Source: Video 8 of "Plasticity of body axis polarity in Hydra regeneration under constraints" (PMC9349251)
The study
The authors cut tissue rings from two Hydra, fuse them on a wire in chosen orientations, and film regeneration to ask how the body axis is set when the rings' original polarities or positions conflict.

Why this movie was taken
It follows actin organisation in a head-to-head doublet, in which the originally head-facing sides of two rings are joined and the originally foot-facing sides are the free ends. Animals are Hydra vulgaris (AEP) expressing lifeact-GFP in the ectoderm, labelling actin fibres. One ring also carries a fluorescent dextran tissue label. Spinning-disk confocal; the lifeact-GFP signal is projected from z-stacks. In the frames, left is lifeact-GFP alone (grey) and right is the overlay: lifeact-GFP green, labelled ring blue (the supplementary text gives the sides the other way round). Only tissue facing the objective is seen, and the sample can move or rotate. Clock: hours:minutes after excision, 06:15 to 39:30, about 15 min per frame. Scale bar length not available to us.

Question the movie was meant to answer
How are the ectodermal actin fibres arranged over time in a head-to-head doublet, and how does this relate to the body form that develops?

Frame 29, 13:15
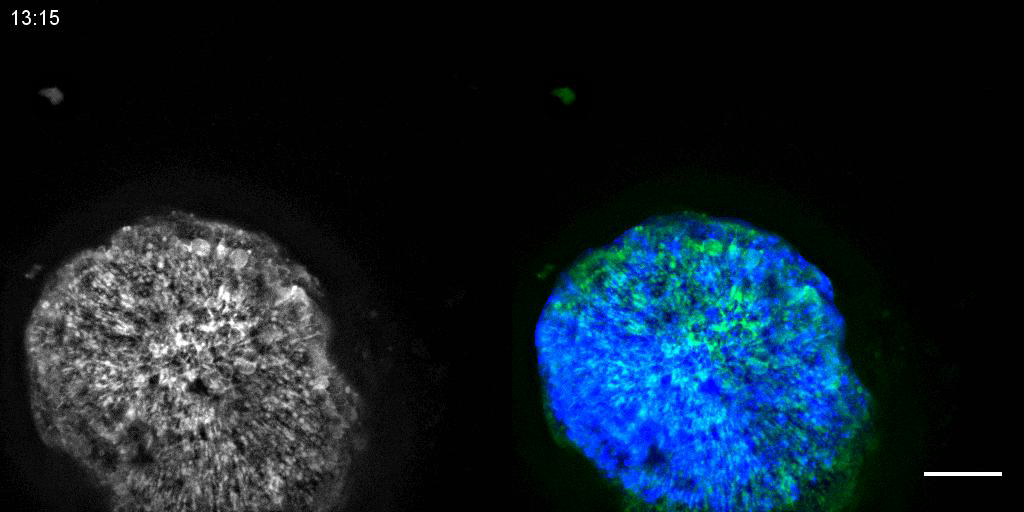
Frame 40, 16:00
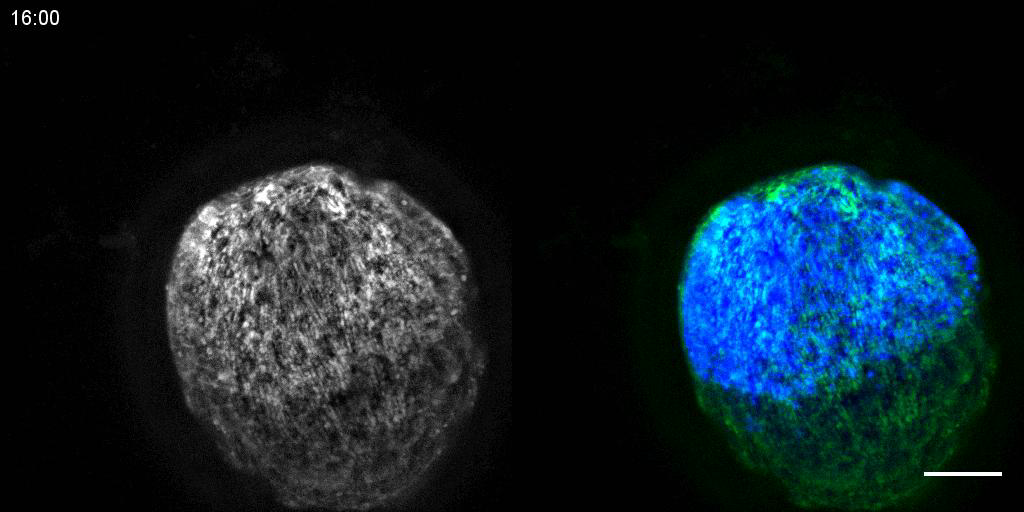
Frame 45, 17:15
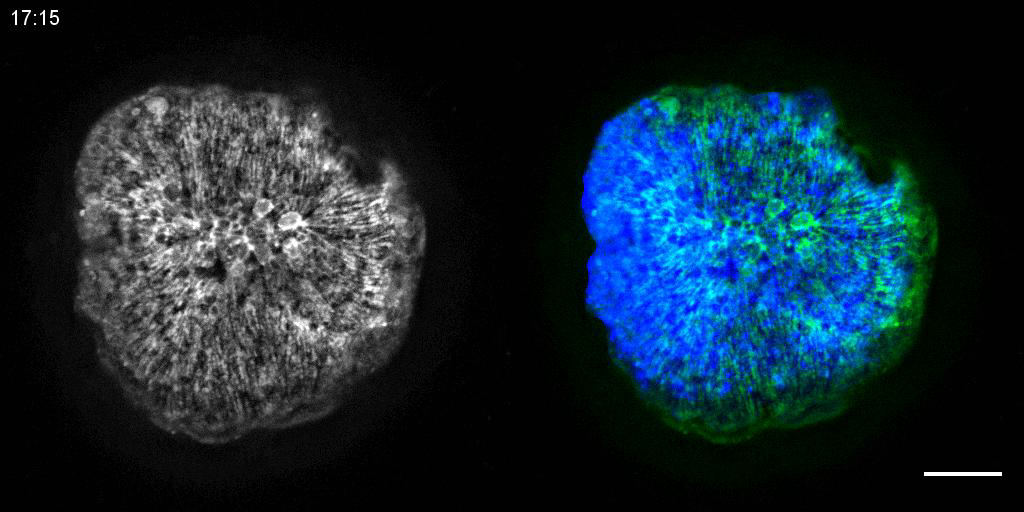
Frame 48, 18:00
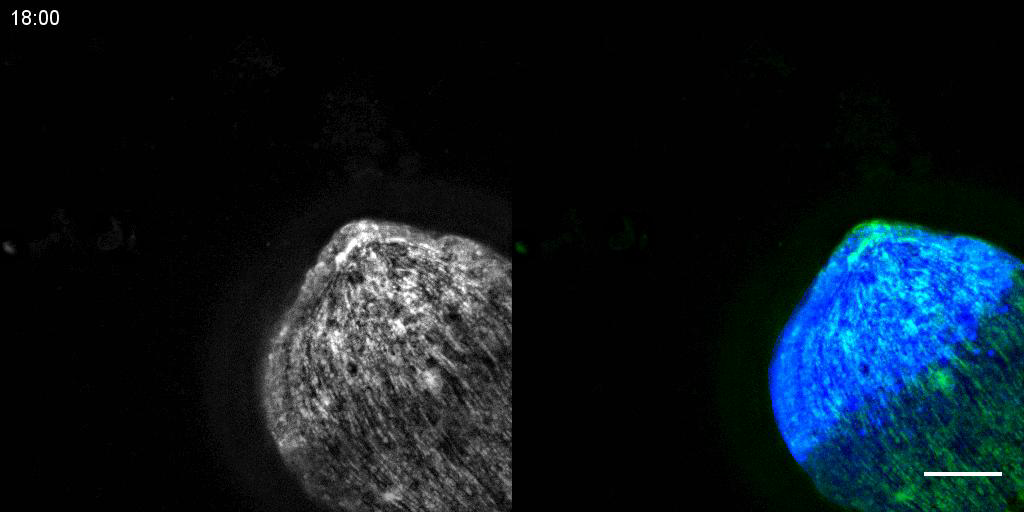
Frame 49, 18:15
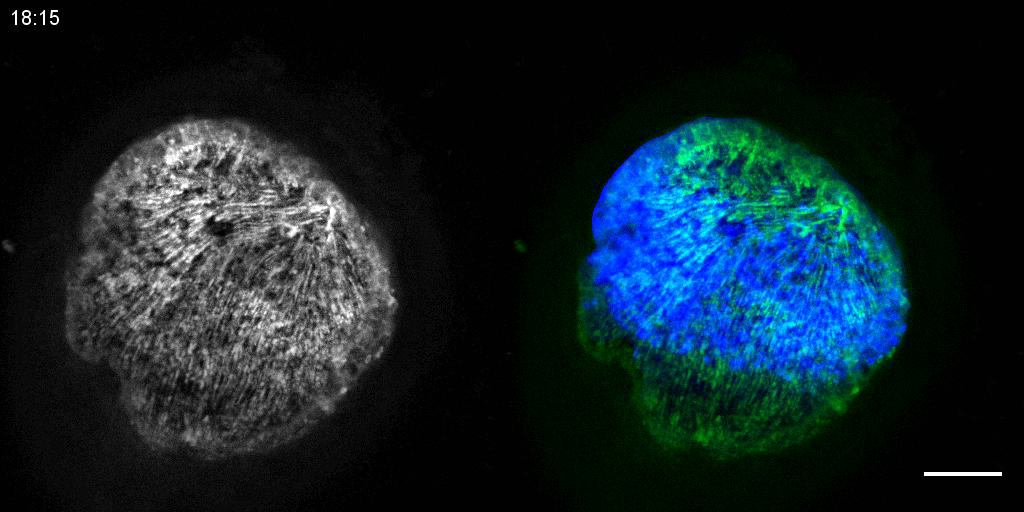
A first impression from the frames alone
An extended closure defect resolves into one off-centre focus, and a persistent slit is left as a gap within the ordered array. Seen: a dextran-filled gap poor in lifeact persists from about 13:15 to 23:15. It lies apart from a bright actin focus, and around 16:15-17:15 fibres fan near both. By 17:30-18:15 straight fibres bridge them, fibres pass the slit without turning around it, and only the focus keeps an aster. The focus then lies to one side of the cap and later caps a tip. Inference: either two half-asters merged, or the disordered closure line ordered from one end. In both cases one end of the closure line was selected, hours before any head structure appeared. This would be a directly visible step in choosing the future mouth site.

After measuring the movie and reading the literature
Muscle-fibre star settles away from a dark patch
In one fused Hydra graft, the muscle fibres at a sealed end converge loosely at first, and after about 18 hours their star-shaped meeting point lies about a tenth of a millimetre from a long-lived actin-poor patch, at the tip where head structures then appear.

When a Hydra ring seals, its lengthwise muscle fibres meet at the closed end in a star, or aster. In this graft the sealed end would normally have made a foot, but head structures formed there. The first reader proposed that one end of a closure line was chosen as the future mouth, leaving a dark slit behind.

That mechanism is not shown. Early defect maps are noise. Winding at the slit is zero on the smallest loop in 7 of 7 frames at 16:15-17:45 and inconsistent on the largest. Sealing was over before filming, so the slit cannot be called the closure site, and no cells were marked. Nor is a clean tightening shown: the area of high convergence is the same early and late, and although peak number falls (11 of 15 frames to 1 of 8 with more than one peak), five of those eight are cropped. Only three late frames show the full cap.

What is seen is simpler. The slit is tissue: in 27 of 27 frames tested it has about a quarter of the surrounding lifeact but near-normal dextran. The bright focus is a different place, 86-110 px (roughly 110-140 um) away in 9 of 9 frames at 17:00-17:45 and 22:00-23:00. From 18:15 the fibres do not wind around the slit on the two smaller loops (9 of 9 frames; 7 of 9 on each larger loop). At the focus they wind by at least half a turn in 7 of 9, though by a full turn on any loop in only 3 of 9. Comparing convergence near the slit with that farther away in the same frame, the balance moves away from the slit: 6 of 7 late frames, and 0 of 13 early ones, lie at -0.12 or lower. Frames are not independent, and early convergence near the slit often does not beat random positions.

The simplest reading is that a spread-out aster settled off-centre while fibres re-formed, near a patch with weak lifeact. Tilt and projection may explain part of it. The single ring of Movie 7 also has fewer peaks later, clearly with one kernel and not with the other. Movie 9 has a lasting dark patch among parallel fibres, a loose analogue only.

The source paper says edge asters may be a point or spread out and prints the 17 h view with the slit unmarked. The nearest paper, on strips, already reports an aster that forms away from the attachment point inside the closure zone and marks the mouth. What is left is one further example, in one polarity-reversed doublet. Cap-on z-stacks and marked cells would be needed to test site choice.

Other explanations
1. Tilt, inflation and projection depth account for the change (about 28%). For: single and multi-peak frames alternate; four of seven late scores come from tilted views; area is unchanged; no z-stacks. Against: near-minus-far is a within-frame comparison and also holds in the late cap-on frames 65, 67 and 68 (3 of 3); the aster there is plain to the eye.
2. Two +1/2 defects along a closure line merge at one end (about 6%). For: two-peaked scores and oblique bridging fibres at 17:30-17:45. Against: early winding is noise; no horseshoe pattern is resolved; slit-focus distance does not shrink. Not properly testable here.
3. The slit is the closure scar or a rupture site and one end of the line was chosen (about 6%). For: it lies near the early convergence; ruptures form at actin foci in Hydra (PMC11925399). Against: it contains dextran and lasts 10 h; sealing was not filmed.

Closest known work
Nearest: PMC8872179 (opened). In strips the aster forms inside the disordered closure region, not at the attachment point but a few cell diameters from the original edge, at 8+-1 h (N = 10), stays fixed to the cells and marks the mouth (aster predictive in 22 of 24); +1/2 pairs merge at the foot. Same: off-centre aster in a disordered closure zone, hours before the head. Left as new: one polarity-reversed doublet, a later time, and a dark patch giving a tissue reference.
PMC9349251 (source, opened): same doublet; broad or point-like edge aster predicts the mouth; relocation and slit not described.
PMC11925399 (opened): actin foci at cap centres become +1 defects at the future head, with photoactivated cells; ruptures at foci. Differs: fragments, central focus.
PMC11740953 (opened): aster position correlates with head site; two heads, two asters. Differs: compression.
PMC12358849 (abstract seen, not opened): order emerges in aggregates.

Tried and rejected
Claim that the aster tightens: dropped as a measured result, because aster area is unchanged and the fall in peak number is confounded by cropped late frames. Half-defect maps: too noisy early. Loop winding: clean on a synthetic aster, size-dependent early and variable even at the clear late focus. Radial-alignment peaks: false hits along the outline, so the edge was eroded. Random-disc comparison: early near-slit score not reliably unusual. Movie 9 patch as a strict control: weakened by lower dextran and imperfect matching. Following slit or focus to the mouth at 37:30: lost in rotations.

